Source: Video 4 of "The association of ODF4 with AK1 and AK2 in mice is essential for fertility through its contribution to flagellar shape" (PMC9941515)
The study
The authors delete the Odf4 gene in mice by CRISPR/Cas9 and examine the shape, movement and energy supply of the sperm flagellum. ODF4 is a protein of the outer dense fibers, cytoskeletal elements that run along the flagellum.

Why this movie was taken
It belongs to the flagellar beat analysis, in which Odf4-/- sperm (this movie, labelled in the frame) are compared with Odf4+/+ sperm (Video 3). Beat frequency was measured halfway along the midpiece (the proximal flagellum, about 22 µm long in this analysis) and at two points on the principal piece (the distal flagellum), before and after capacitation in TYH medium. It is a single greyscale transmitted-light panel with no fluorescent marker. The head was held at the same position during each analysis. The paper describes recording at 30 fps and at 1,000–1,200 fps; which applies here, the playback speed and the capacitation state are not stated. There is no clock or scale bar; head length is about 7 µm.

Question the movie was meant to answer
How does each part of the flagellum move in a sperm lacking ODF4?

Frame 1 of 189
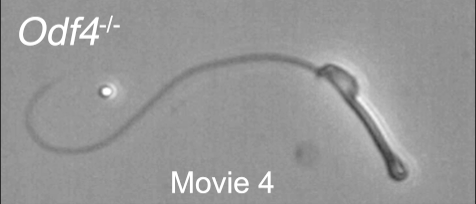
This is a single mouse sperm whose tail appears folded back on itself. Normally the hooked head leads, followed by the mitochondria-wrapped midpiece and the longer, thinner principal piece, sheathed in fibrous protein. Along both, dynein motors slide the axonemal microtubule doublets, and sliding that switches sides becomes bends travelling toward the tip. Outer dense fibers lie outside the doublets, stiffening the flagellum and bracing it against its own forces. The movie asks how each segment moves without ODF4, one of their proteins.

In this cell the thick shaft leaves the head and ends in a rounded loop, while a thin tail emerges past the opposite end of the head. A dark line runs from the shaft beneath the head into that tail, so the principal piece probably doubles back alongside the midpiece in a hairpin. The shaft is about two head lengths, or roughly 15 µm, which falls short of the 22 µm midpiece; head length is a coarse scale, so the turn could lie in the distal midpiece or at its end. Other mouse mutants fold at the midpiece-principal piece junction (PMC10453820, PMC11094962). The rounded swelling there could be the tight turn alone or include retained cytoplasm.

The free principal piece holds a shallow curve and a strong opposite bend toward its tip, consistent with active beating, but one frame cannot show motion. Nor can one cell show that losing ODF4 caused the fold.

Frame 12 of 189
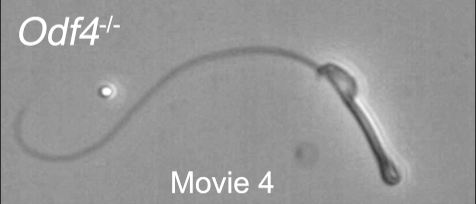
The free principal piece is beating: a bend is travelling toward its tip, as expected if dynein-driven sliding is being switched in sequence along the axoneme. The distal bend shifts tipward by roughly 2 µm, judged against the head, and the end piece uncurls as the bend runs out. Behind it, the opposite bend nearest the head becomes slightly higher. The direction is the normal one, base to tip, so losing ODF4 has not abolished wave propagation in this part of the tail.

The doubled-back shaft behaves differently. It swings a few degrees about the held head, toward the concave side of the nearby arch, with little change in its own curvature, and the hairpin does not open. The midpiece and returning principal piece therefore move almost as one stiff lever. This swing could be active bending near the head or neck, or passive recoil against the beating tail; the frames cannot separate these. Without a known frame rate, no beat frequency follows.

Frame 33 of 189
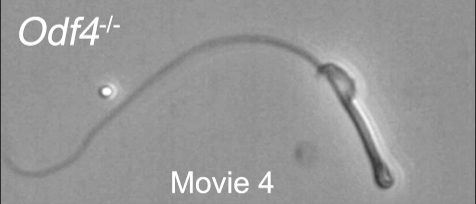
The free principal piece keeps driving the same wave tipward, at a steady pace. Its distal bend advances by roughly 4 µm, judged against the head, and the end piece now runs out of view. The opposite arch nearer the head deepens, its crest rising by nearly 2 µm, so dynein-driven sliding is probably still building curvature there while the older bend travels on. The segment just before the distal bend becomes locally steeper, perhaps where bending switches direction.

The hairpin stays closed, and its looped end swings about 5° further toward the concave side of the arch. Where the principal piece emerges past the head, it rotates in the same sense, so the two sides tilt like a seesaw about the nearly stationary head. This strengthens the idea that the returning principal piece mechanically couples the folded midpiece to the beating tail. The tilt still does not reveal which part drives it, and no separate wave is evident along the folded shaft.

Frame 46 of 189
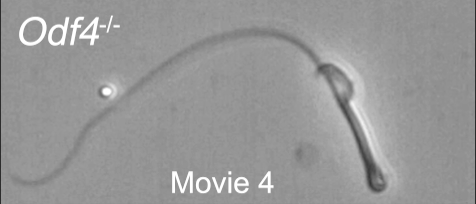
The principal piece is adding curvature at its head end while the older bend runs out at its tip. The arch deepens by about 1 µm, and its crest now lies nearer the head because the emerging tail has become steeper. That segment rotates by roughly 9°, more than the folded shaft does, so the deepening is not only a rigid tilt; dynein-driven sliding is probably bending the tail just past the head, although hydrodynamic load could contribute.

Farther out, the distal bend drops by roughly 1 µm and less tail remains beyond it. The end of the tail is drawn back into view as the principal piece steepens. The steep segment behind that bend sharpens into a distinct kink, perhaps a local concentration of curvature where the bending direction is about to reverse.

The folded shaft swings only about 3° further in the same direction, and the hairpin stays closed. The midpiece is still moving, but mainly as part of this lever, with no clear travelling bend of its own.

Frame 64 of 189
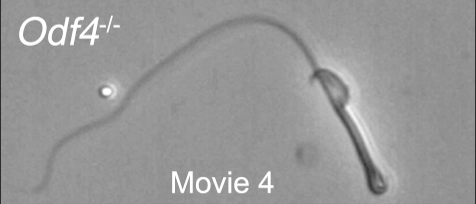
The principal piece is starting a second, shorter wave on its distal half. The kink noted earlier travels roughly 5–6 µm tipward, faster late in the interval, and becomes a clear bend of the same sense as the arch. Behind it an opposite bend deepens, supporting the guess that bending was about to reverse there, while the old distal bend has nearly run out at the tip. This alternation fits dynein-driven sliding switching sides, but the new bend grows beside a stationary particle, so local obstruction could also shape it.

Nearer the head, the arch crest rises another 2 µm. The emerging tail keeps steepening and comes more into line with the folded shaft, placing curvature farther along the tail. The shaft has stopped its earlier swing and turned back by about 3°, opposite to the tail's rotation. The seesaw coupling is therefore not rigid: the tail bends relative to the closed hairpin, although the midpiece still shows no clear travelling bend.

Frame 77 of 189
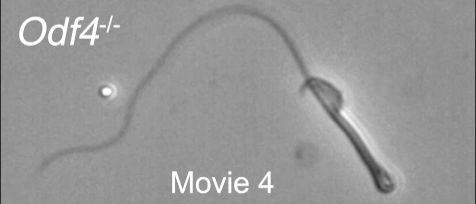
The principal piece is carrying both of its waves tipward while curvature keeps building in the arch. The arch crest rises about 2 µm and moves some 2-3 µm along the tail. Farther out, the opposite bend tightens and shifts by about 4 µm, clear of the particle, while the bend ahead of it unwinds and the end piece swings up. Because the opposite bend keeps growing as it moves away from the particle, obstruction now seems a weaker explanation than switched dynein sliding.

The folded shaft turns back faster, by about 9°, while the tail a few µm beyond the head steepens. A reverse bend therefore deepens where the tail passes the head, possibly the start of the next half-wave. The head turns with the shaft and shifts about 1 µm toward the concave side, so it is less fixed a pivot than I described. This looks like counter-rotation of the stiff hairpin against the beating tail, though active bending within the midpiece remains possible. The hairpin stays closed.

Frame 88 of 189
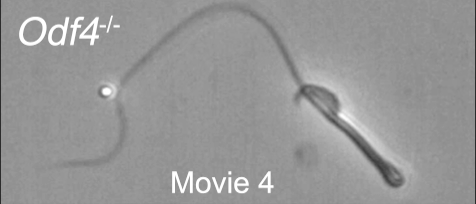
The principal piece keeps passing curvature tipward, and its distal half now reaches the stationary particle. The opposite bend advances about 3 µm and tightens to nearly a right angle, while the bend ahead of it finishes unwinding. Behind it, the tail swings up to the edge of the particle, and a sharp corner of the arch's sense forms there, with an almost straight stretch leading back to the arch. Switched dynein sliding probably drives the bend. Contact could be concentrating it, but the particle does not shift, so the two may only overlap in projection.

The arch has nearly stopped rising; its crest mainly moves about 1 µm tipward. The folded shaft turns back another 10° or so with the head, while the emerging tail barely changes angle. The reverse bend at the head therefore deepens, supporting a new half-wave there, although hairpin rotation could produce it passively. The closed shaft keeps much the same shape, still without a clear midpiece wave.

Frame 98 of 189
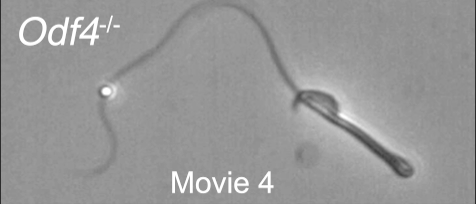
The principal piece now seems to be launching the next half-wave: the reverse bend, earlier concentrated where the tail passes the head, extends onto the free tail, so active propagation looks more likely than hairpin rotation alone. The arch ahead of it rises by a little under 1 µm, to the edge of view, while its crest moves about 1.5 µm tipward.

Farther out, the opposite bend advances another 3-4 µm and the end piece shortens beyond it. The tail sweeps across the stationary particle without displacing it or being stopped, so they probably lie at different depths; brief drag remains possible. The formerly straight stretch before the particle now bends opposite to the arch, adding another alternation that fits switched dynein sliding.

The folded shaft turns back about another 9° with the head, its slight curve flattening a little. The midpiece, still closed in the hairpin, shows no clear travelling wave, so propagation is evident only in the free tail.

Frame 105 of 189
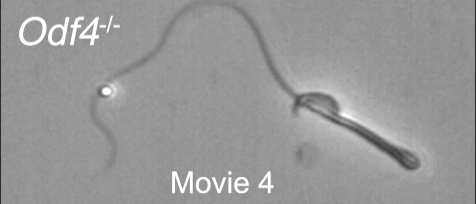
The principal piece is carrying a full train of alternating bends tipward, and the reverse bend born beside the head is now clearly on the free tail. That bend deepens and extends outward as the tail just beyond the head sweeps roughly 1-2 µm toward the concave side, strengthening the case for active propagation. The arch narrows between this bend and the one deepening before the particle, as expected if dynein sliding is switching sides in successive segments. Beyond the particle, the sharp corner becomes a rounded bend that moves past it, so lasting obstruction looks unlikely. The older opposite bend is running out, and the end piece unwinds with it.

The folded shaft turns back about another 5°, with less rotation of the head and no clear midpiece wave. Its end shows a dark rim around a lighter centre, which fits a tight flagellar turn better than a solid cytoplasmic droplet, though retained cytoplasm is not excluded.

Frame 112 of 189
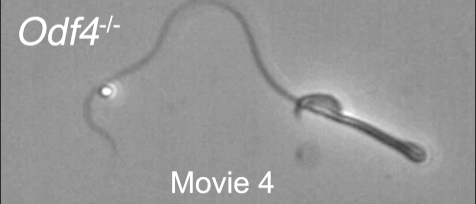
The principal piece is now bending its proximal free part further toward the concave side, so the new half-wave is gaining curvature as well as moving tipward. The arch's near flank sweeps about 2 µm tipward while its crest moves about 1-2 µm. The bend before the particle also deepens, so the arch narrows between two opposite bends. Beyond the particle, the rounded arch-sense bend swings outward by about 1 µm and the old opposite bend continues to run out, with the visible tip drawn back about 2 µm.

The folded shaft turns another 5° or so, and the emerging tail now rotates the same way by roughly 10°, with the head turning less. The seesaw seen early on has thus resumed in reverse, after a phase when the shaft turned while the tail lagged. This fits the closed hairpin reacting, with a delay, to an oscillating principal piece, though weak active midpiece bending could do the same. No travelling midpiece bend is clear.

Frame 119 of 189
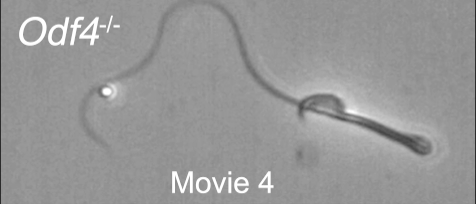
The principal piece is clearing one wave and enlarging the next. Its old opposite bend has run out, leaving the visible tail beyond the particle as one smooth, arch-sense curve that swings outward by roughly 0.5-1 µm. Nearer the head, the reverse bend moves tipward and becomes broader, carrying the arch's near flank about 2 µm with it. The crest advances 1-2 µm and the far flank steepens as the bend before the particle deepens. This ordered replacement fits dynein-driven sliding switching sides along the axoneme, and shows that the unfolded part can pass successive bends without ODF4.

The hairpin turns another 5° or so at a steady pace, while the emerging tail turns roughly 10° the same way, bringing the two closer to alignment. The head barely rotates and shifts about 0.5 µm toward the loop, as if pushed by the tail. Two parallel dark lines beside the head probably are the apposed limbs, though they could be the edges of one. The midpiece still carries no clear wave.

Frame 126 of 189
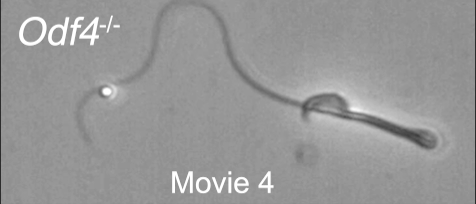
The principal piece is now sending the reverse bend well out along the free tail, so the stretch just past the head flattens by about another 10° and comes almost into line with the folded shaft. The arch's near flank moves about 2 µm tipward, but its far flank only about 0.5 µm, so the arch narrows and the bend before the particle tightens. Curvature is probably crowding there because the wave slows, through waning dynein drive or greater drag; the frames cannot say which. Beyond the particle, the arch-sense bend unwinds and the visible tip swings outward by roughly 3 µm.

The shaft turns only about 3-4°, slower than before. The head slips another 0.5-1 µm toward the loop, the direction in which tipward waves should push the cell. Dark lines spread apart inside the swollen end, supporting two limbs meeting in a hairpin, possibly within retained cytoplasm. The midpiece still shows no clear travelling bend.

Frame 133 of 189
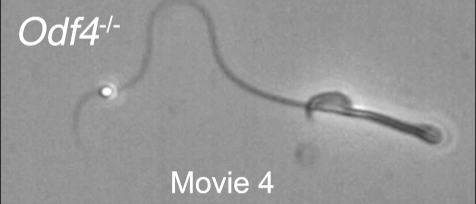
The principal piece keeps carrying its main arch tipward, and the crowding I described is easing only slightly. The arch's near flank advances about 2 µm, and the far flank now moves about 1 µm and stands nearly upright. Because the far flank has picked up speed, steadily waning dynein drive looks less likely as the cause of its earlier lag, although the arch still narrows. Beyond the particle, the bend continues to unwind and the fading tip swings outward by roughly 1.5 µm.

Beside the head, the emerging tail turns another 7° or so and now lies slightly flatter than the folded shaft. The tail and shaft therefore form a gentle curve of the arch's sense, possibly the start of the next half-wave. The shaft turns only about 2-3°, a continued slowing that suggests its swing is nearing reversal. The head slips another 0.5 µm or so toward the loop. The hairpin stays closed, and no travelling midpiece bend is clear.

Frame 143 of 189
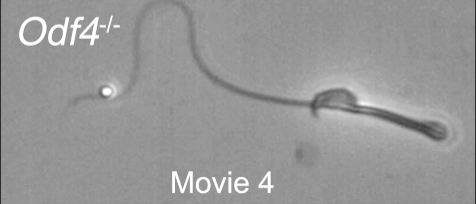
The principal piece is starting its next half-wave beside the head, which strengthens my earlier guess. The emerging tail flattens by roughly another 9° while the folded shaft turns only about 1°, so the arch-sense bend between them deepens. Because the hairpin's swing has nearly stopped, hairpin rotation cannot account for most of this bend; dynein-driven sliding in the tail itself is the likelier source, though drag on the tail could add to it.

Farther out, the main arch keeps travelling: its near flank advances about 3 µm and its far flank nearly 2 µm, so it still narrows, and the bend ahead of it is pushed closer to the particle. Beyond that, the old arch-sense bend has almost run out, and the fading tip swings outward by about 5 µm.

The head and closed hairpin shift together by about 1 µm toward the loop, with little change in shape. This fits thrust from the free tail pushing the whole folded unit, with still no clear midpiece wave.

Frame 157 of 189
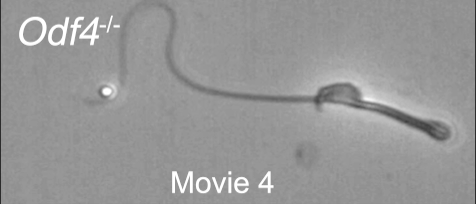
The hairpin has reversed its swing, and the new half-wave beside the head deepens. The folded shaft tilts back about 3-4° toward the arch's concave side while the emerging tail flattens by roughly 4°. The head, where they meet, rises nearly 1 µm as the looped end stays almost level. Opposite rotations either side of the head fit active bending there with the stiff hairpin counter-rotating, although both limbs overlap, so weak midpiece bending remains possible. The shaft last reversed roughly 90 frames before this turn, suggesting about half a beat has passed.

Farther out, the main arch travels on and narrows: its near flank advances about 4 µm and now leans past upright, its far flank about 2 µm. The reverse bend behind it tightens as it moves tipward. The bend ahead reaches and passes the particle, and the tip draws back about 3 µm. The fainter distal tail may be leaving focus, so some shortening could be out-of-plane motion. The midpiece still shows no clear travelling wave.

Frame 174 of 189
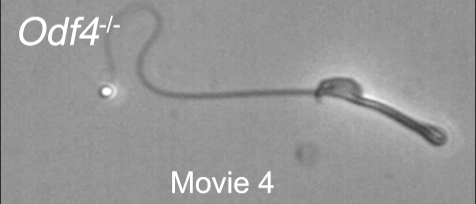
The principal piece is winding its reverse bend into a tight turn while carrying it tipward. The bend advances about 4-5 µm, roughly twice as far as the arch crest and far flank. The arch's near flank therefore leans back beneath the crest and the arch pinches into a narrow-necked loop. Dynein-driven sliding is thus probably still strong midway along the free tail, and the wave seems to bunch farther out, perhaps from drag or slower propagation. The tail beyond the arch fades and no longer shows past the particle; shortening of the path and loss of focus probably both contribute.

Beside the head, the next half-wave deepens mainly because the hairpin swings faster: the folded shaft tilts another 6-7°, while the emerging tail turns only about 4° the opposite way, to just past level. The head rises about 1 µm and the looped end now drops by somewhat less, supporting counter-rotation about a bend at the head. Slippage toward the loop has almost stopped, so net thrust probably varies through the beat. The hairpin stays closed, with no clear midpiece wave.

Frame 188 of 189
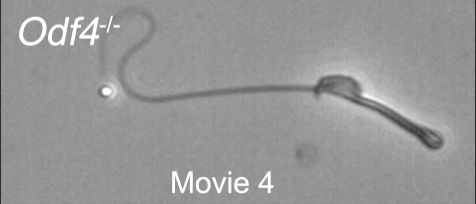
The principal piece is passing its newest half-wave from the head region onto the free tail. The emerging tail stays nearly level beside the head, but farther out it now slopes about 4-5° more steeply toward the reverse bend, so the arch-sense curvature has spread outward. This supports active propagation over hinging at the head alone. The reverse bend still leads, moving about 3-5 µm tipward while the arch moves only about 1 µm, so the arch's neck narrows further. The wave is still bunching, and the faint distal tail leaves its cause unresolved.

The folded shaft tilts another 5° or so and the head rises slightly, continuing the counter-rotation, with almost no slippage. The hairpin remains closed to the end. In this Odf4-/- cell, dynein-driven bends clearly propagate only along the free principal piece, while the midpiece mostly swings as a lever. Because the fold itself could restrain the midpiece, this movie cannot show whether its motor is weak, and it ends before a second full beat would confirm the period.

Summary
In this Odf4-/- sperm, the flagellum is folded into a closed hairpin, and clear travelling bends appear only in the principal piece that emerges past the head. Such bends normally come from dynein sliding axonemal doublets and switching sides; outer dense fibers stiffen the flagellum.

From frames 1 to 64, the first arch deepens, the older distal bend runs out and a shorter wave forms farther along. The folded shaft swings toward the arch's concave side until about frame 50, then turns back. A reverse bend grows beside the head by frame 77 and is well out on the free tail by frame 105. The arch narrows as it travels.

The shaft nearly stops by frame 143, after a swing of about 50°, and is swinging back by frame 157 as another half-wave forms. By frame 188 that curvature has spread outward, while the arch is pinched and the distal tail faint. The shaft reverses at about frames 50 and 140, roughly half a beat. The file repeats pictures, so this spans only about 27 distinct images, and its real duration is unknown.

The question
The movie answers partly. The principal piece bends with large amplitude and passes alternating bends tipward (frames 64, 105, 133 and 188), so this cell's motor and side-switching probably work there without ODF4. The midpiece mostly swings as a lever with the returning limb: the shaft turns through about 50°, while the bend within it changes by only about 10° or less, and no travelling bend is clear (frames 1–188). In the Odf4+/+ sperm of Video 3, a similar length of unfolded midpiece bends by about 50° one way and 60° the other.

Overlapping limbs hide weak midpiece beating, and the fold could itself restrain it, so the contrast need not mean a weak midpiece motor. One cell per genotype, less than a confirmed full beat, and unknown frame rate and capacitation state give neither segment frequencies nor a genotype effect.

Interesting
First, the turn lies only about 15 µm from the head's base, using head length as scale, short of a 22 µm midpiece. It may nevertheless mark the midpiece's end: in Odf4-/- cells of Video 8, listed as detergent-treated, the tail is opened to a kink where the thick segment thins, at a similar 2.0–2.4 head lengths. Straight Odf4-/- tails beat in Video 10, after detergent and ATP. The fold is therefore probably held by membrane or retained cytoplasm at a weak site, and the axoneme can work once released. Confidence is moderate. Annulus (SEPT4) labelling and filming one cell through detergent treatment would test this.

Second, the shaft reverses before the emerging tail both times, by roughly 20–35 frames (near frames 50 and 140), and counter-rotates against it at frames 157–188. The order fits a wave starting in the hairpin and passing outward, but passive reaction could do the same. Confidence in the phase difference is moderate, in its cause low. Tracking both limbs at known frame rate, with local laser inactivation of the midpiece, could separate these.

Third, the reverse bend catches the arch (frames 174–188), suggesting slower distal propagation, drag or out-of-plane motion. The Odf4+/+ tail winds into a similar tight distal loop and fades late in Video 3, so this is probably not peculiar to losing ODF4. Three-dimensional tracking at varied viscosity would help find the cause.

